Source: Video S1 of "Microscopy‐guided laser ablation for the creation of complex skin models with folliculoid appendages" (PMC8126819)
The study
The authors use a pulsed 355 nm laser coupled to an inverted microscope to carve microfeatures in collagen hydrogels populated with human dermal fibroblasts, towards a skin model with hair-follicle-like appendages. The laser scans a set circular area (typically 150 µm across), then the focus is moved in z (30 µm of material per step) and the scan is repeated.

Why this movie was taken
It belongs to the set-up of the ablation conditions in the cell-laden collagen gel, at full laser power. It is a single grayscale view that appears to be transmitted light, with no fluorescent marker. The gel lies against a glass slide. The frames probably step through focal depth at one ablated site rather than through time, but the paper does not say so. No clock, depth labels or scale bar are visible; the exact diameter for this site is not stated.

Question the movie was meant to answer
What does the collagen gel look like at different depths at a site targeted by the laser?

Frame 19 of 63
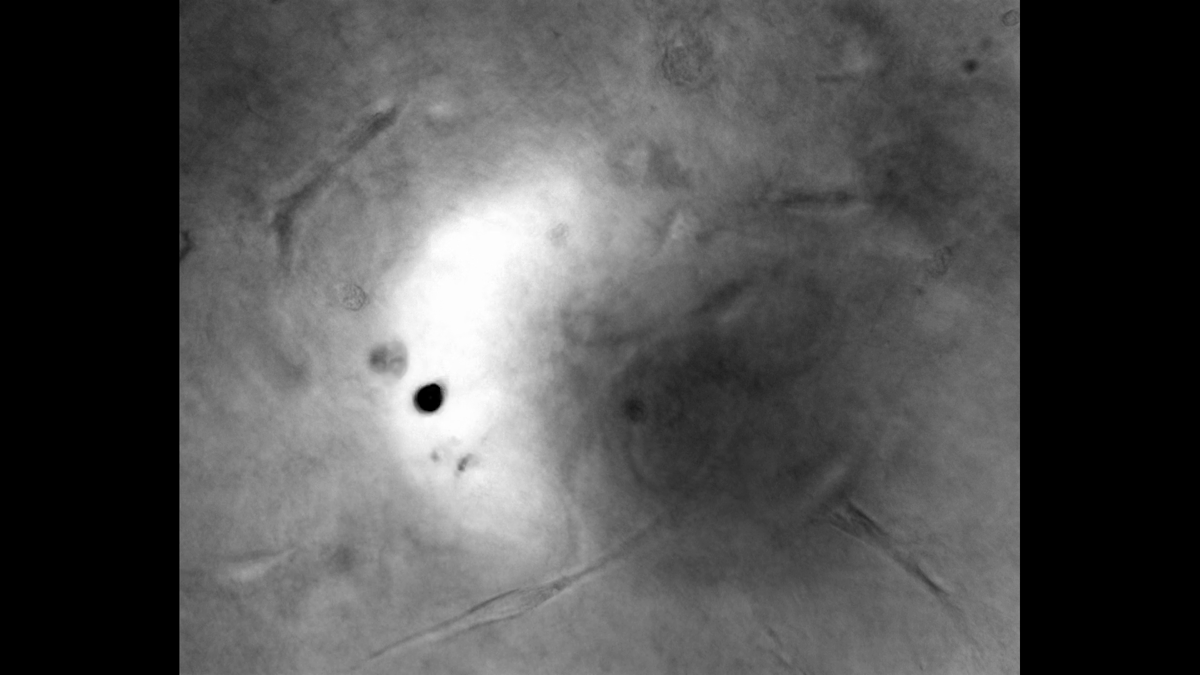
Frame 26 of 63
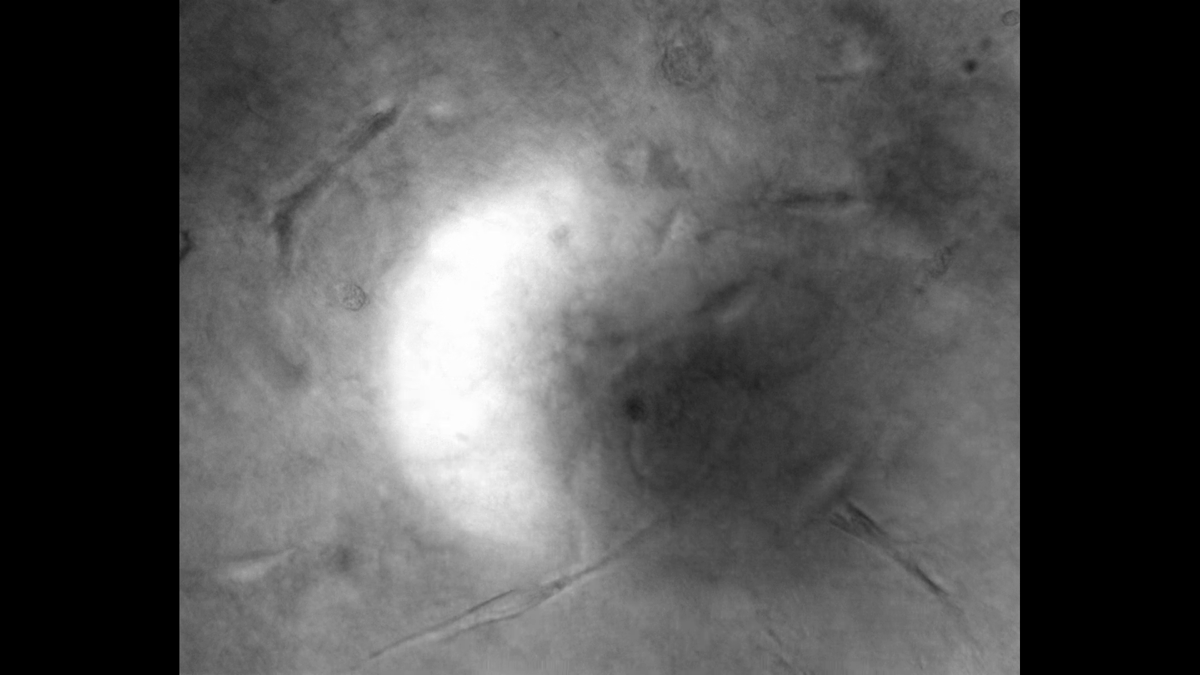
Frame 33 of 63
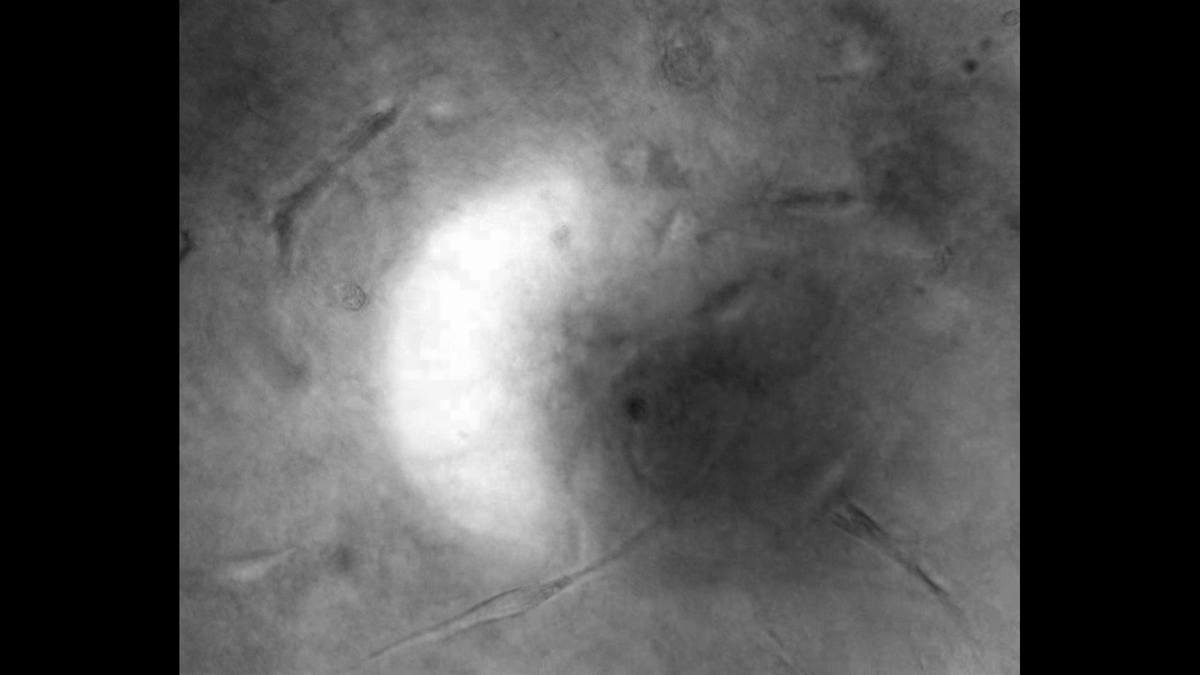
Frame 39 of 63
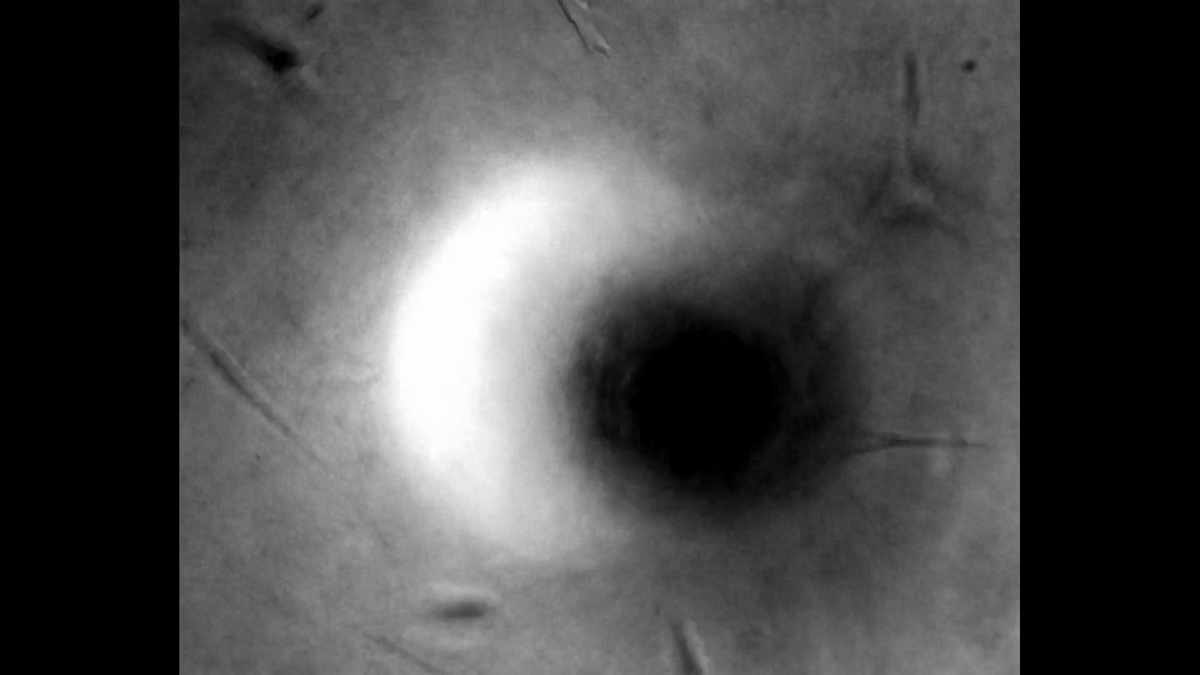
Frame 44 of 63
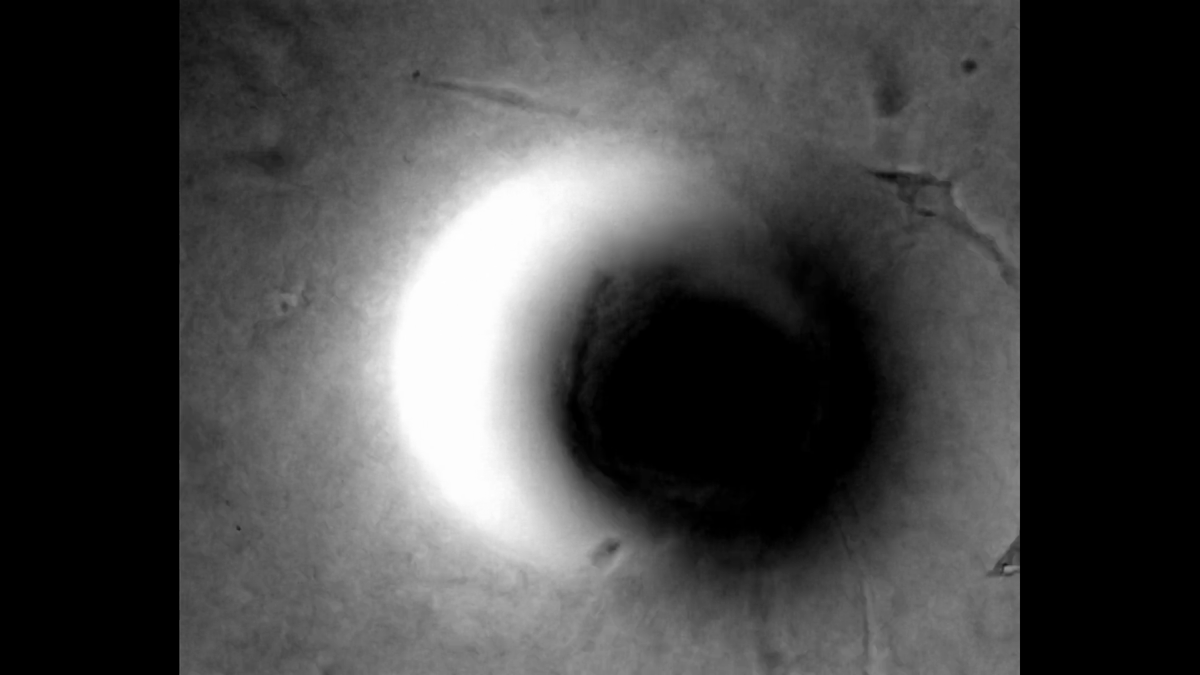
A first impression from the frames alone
Small and large bubbles may obey the same dissolution law, giving a clock to a movie without one. Seen: the dense small bubble is roughly 12-13 display pixels wide in frame 19, about 7-8 in frame 21, and gone in frame 23. The large bubble is about 130 pixels wide in frame 56, and my earlier summary put its loss at about 0.7% of diameter over frames 56-63; those last frames are not on the sheets. Established: diffusion-limited dissolution removes roughly constant diameter squared per unit time, with surface tension speeding up small bubbles. Inference: both bubbles lose some tens of square pixels per frame, the same order. The large bubble's persistence may then need no special stabilisation, contrary to the emphasis on pinning. With a scale bar and gas properties the shrinkage could also give an approximate frame interval.

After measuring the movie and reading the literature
Bubbles shrink alike roughly, but give no clock
Gas bubbles left by laser cutting of collagen lose squared diameter steadily and within about a factor of two of one another in the three pairs compared, as ordinary dissolution predicts, but without a scale, gas data or frame times this cannot date the movie.

The untested parts come first. The movie has no clock, scale or gas data, and the two S1 bubbles are measured in different frames. A clock therefore cannot be calibrated here.

What is seen is sound. In Video S1 a small bubble appears during laser scanning and is gone by frame 23. Its squared diameter (D2) falls by about 318 square pixels per frame (279-358 across thresholds, four points). The large bubble in the well loses 194 per frame over frames 56-63, with three edge definitions agreeing. Focus drift does not explain it: sharpness is steady, tissue nearly still, and only one side retreats while the right rim stays fixed. The ratio is about 1.6, so the reader's "same order" is correct.

Video S2 lets bubbles be compared in the same frames. Two round bubbles, A and B, 49 and 34 pixels wide, lose 885 and 871 square pixels over frames 38-47, a ratio of 1.02. A large bubble loses about 2.1 times as much as A over frames 57-59, when A is nearly gone. So in 3 of 3 usable pairs the rates agree within about twofold, but only 1 of 3 is equal, and the two unequal pairs point in opposite directions.

Other evidence also speaks against an exact law. For A and B, D cubed is straighter than D squared, as expected if surface tension matters. Bubble E was over twice as fast, in other frames. Bubble F lost 278 in one interval while A and B lost 34 and 71. F, however, is ragged and lies beside A, so I withdrew my earlier claim that isolated, matched bubbles differ two- to threefold.

The best reading is ordinary diffusion-limited dissolution with local variation (inference, about 75%). A gas-saturated medium, where surface tension alone drives loss, would give a ratio near 10 in S1. Which local factor produces the twofold spread is untested. The air model implies 0.07 to 25 seconds per frame over assumed conditions, and published laser-bubble lifetimes range from 0.13 to 26 seconds by medium.

One inference survives: at its measured rate the large bubble would last about 475 frames, so its persistence needs no special stabilisation.

The source paper reports bubbles at the first ablated layer but not their shrinkage; Figures 1-3 show no bubble series. Linear loss of squared radius and pinning effects are already published for laser-heated bubbles (PMC4685194). Only the numbers in ablated collagen are new.

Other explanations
1. One exactly shared constant, good as a clock: about 10%. For: A/B ratio 1.02. Against: the other two of 3 pairs differ 1.6- and 2.1-fold, in opposite directions. No calibration exists.
2. Gas-saturated medium, where surface tension alone drives shrinkage: about 5%. It predicts a small/large ratio near 10 in S1; measured 1.6.
3. Unequal frame spacing distorting the S1 ratio: cannot be excluded, about 30% as a contributor. The smooth runs argue only for even spacing inside each run.
4. Focus drift or display change for the S1 large bubble: under 3% (sharpness, still tissue, one-sided rim). Tissue brightness falls only about 71.3 to 70.4.
5. S1 small bubble leaving focus or being hit by the laser: about 10%. Other scan bubbles are still present in frames 19-20; its position is nearly fixed in frames 20-22.
6. Vapour condensation or cooling: thought unlikely over many smooth frames, not tested.

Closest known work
PMC4685194 (passages opened) is nearest: laser-heated plasmonic microbubbles on nanopillars; squared radius falls linearly with time like Epstein-Plesset bulk bubbles for a smoothly dissolving bubble, and pinning alters lifetime. Same: linear squared-size loss, contact effects. Differs: degassed water, no gel. Left as new: only the same numbers in ablated collagen.
PMC9643501 (passages opened): fs-laser gas bubbles in culture media; dissolved air and photodecomposition products; mean lifetimes 167 and 133 ms (PBS, PBS-glucose), 2.04 s (DMEM), 26.2 s (PBS-BSA). Same: residual laser bubbles in cell media. Differs: bubbles under 10 um, no small/large D2 comparison in passages read. Medium dependence weakens an uncalibrated clock.
PMC9492780 (passages opened): persisting fs-filament bubbles; no dissolution-rate test in passages read.
PMC12630036 (abstract opening only): fs-ablated microchannels in collagen and fibrin; bubbles not mentioned there.

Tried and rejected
WITHDRAWN from my first draft: the claim that matched, isolated S2 bubbles in one field differ 2-3-fold. F is ragged and beside its larger neighbour A (gap 13-19 px), so it is not isolated. B had an attached blob until frame 33, which explains its early fast loss. E shares no clean frames with A or B. The remaining F conflict is one interval, 34-35: F -278, A -34, B -71 px2. It counts against a shared rate but F is unreliable.
Also rejected: S1 large-bubble sizes in frames 44-55 (focus); upper-left S2 bubble (partial arc, residual 1-1.8 px); S2 bubble C (-356 px2/frame, blurred); merged tracks; mis-seeded A track; a check A/Large list empty because tracking of A stopped early, so a check values are used. S2 slopes vary with threshold: A -99 to -122, B from frame 38 about -87 to -106 in the matched range. Eight literature searches run.

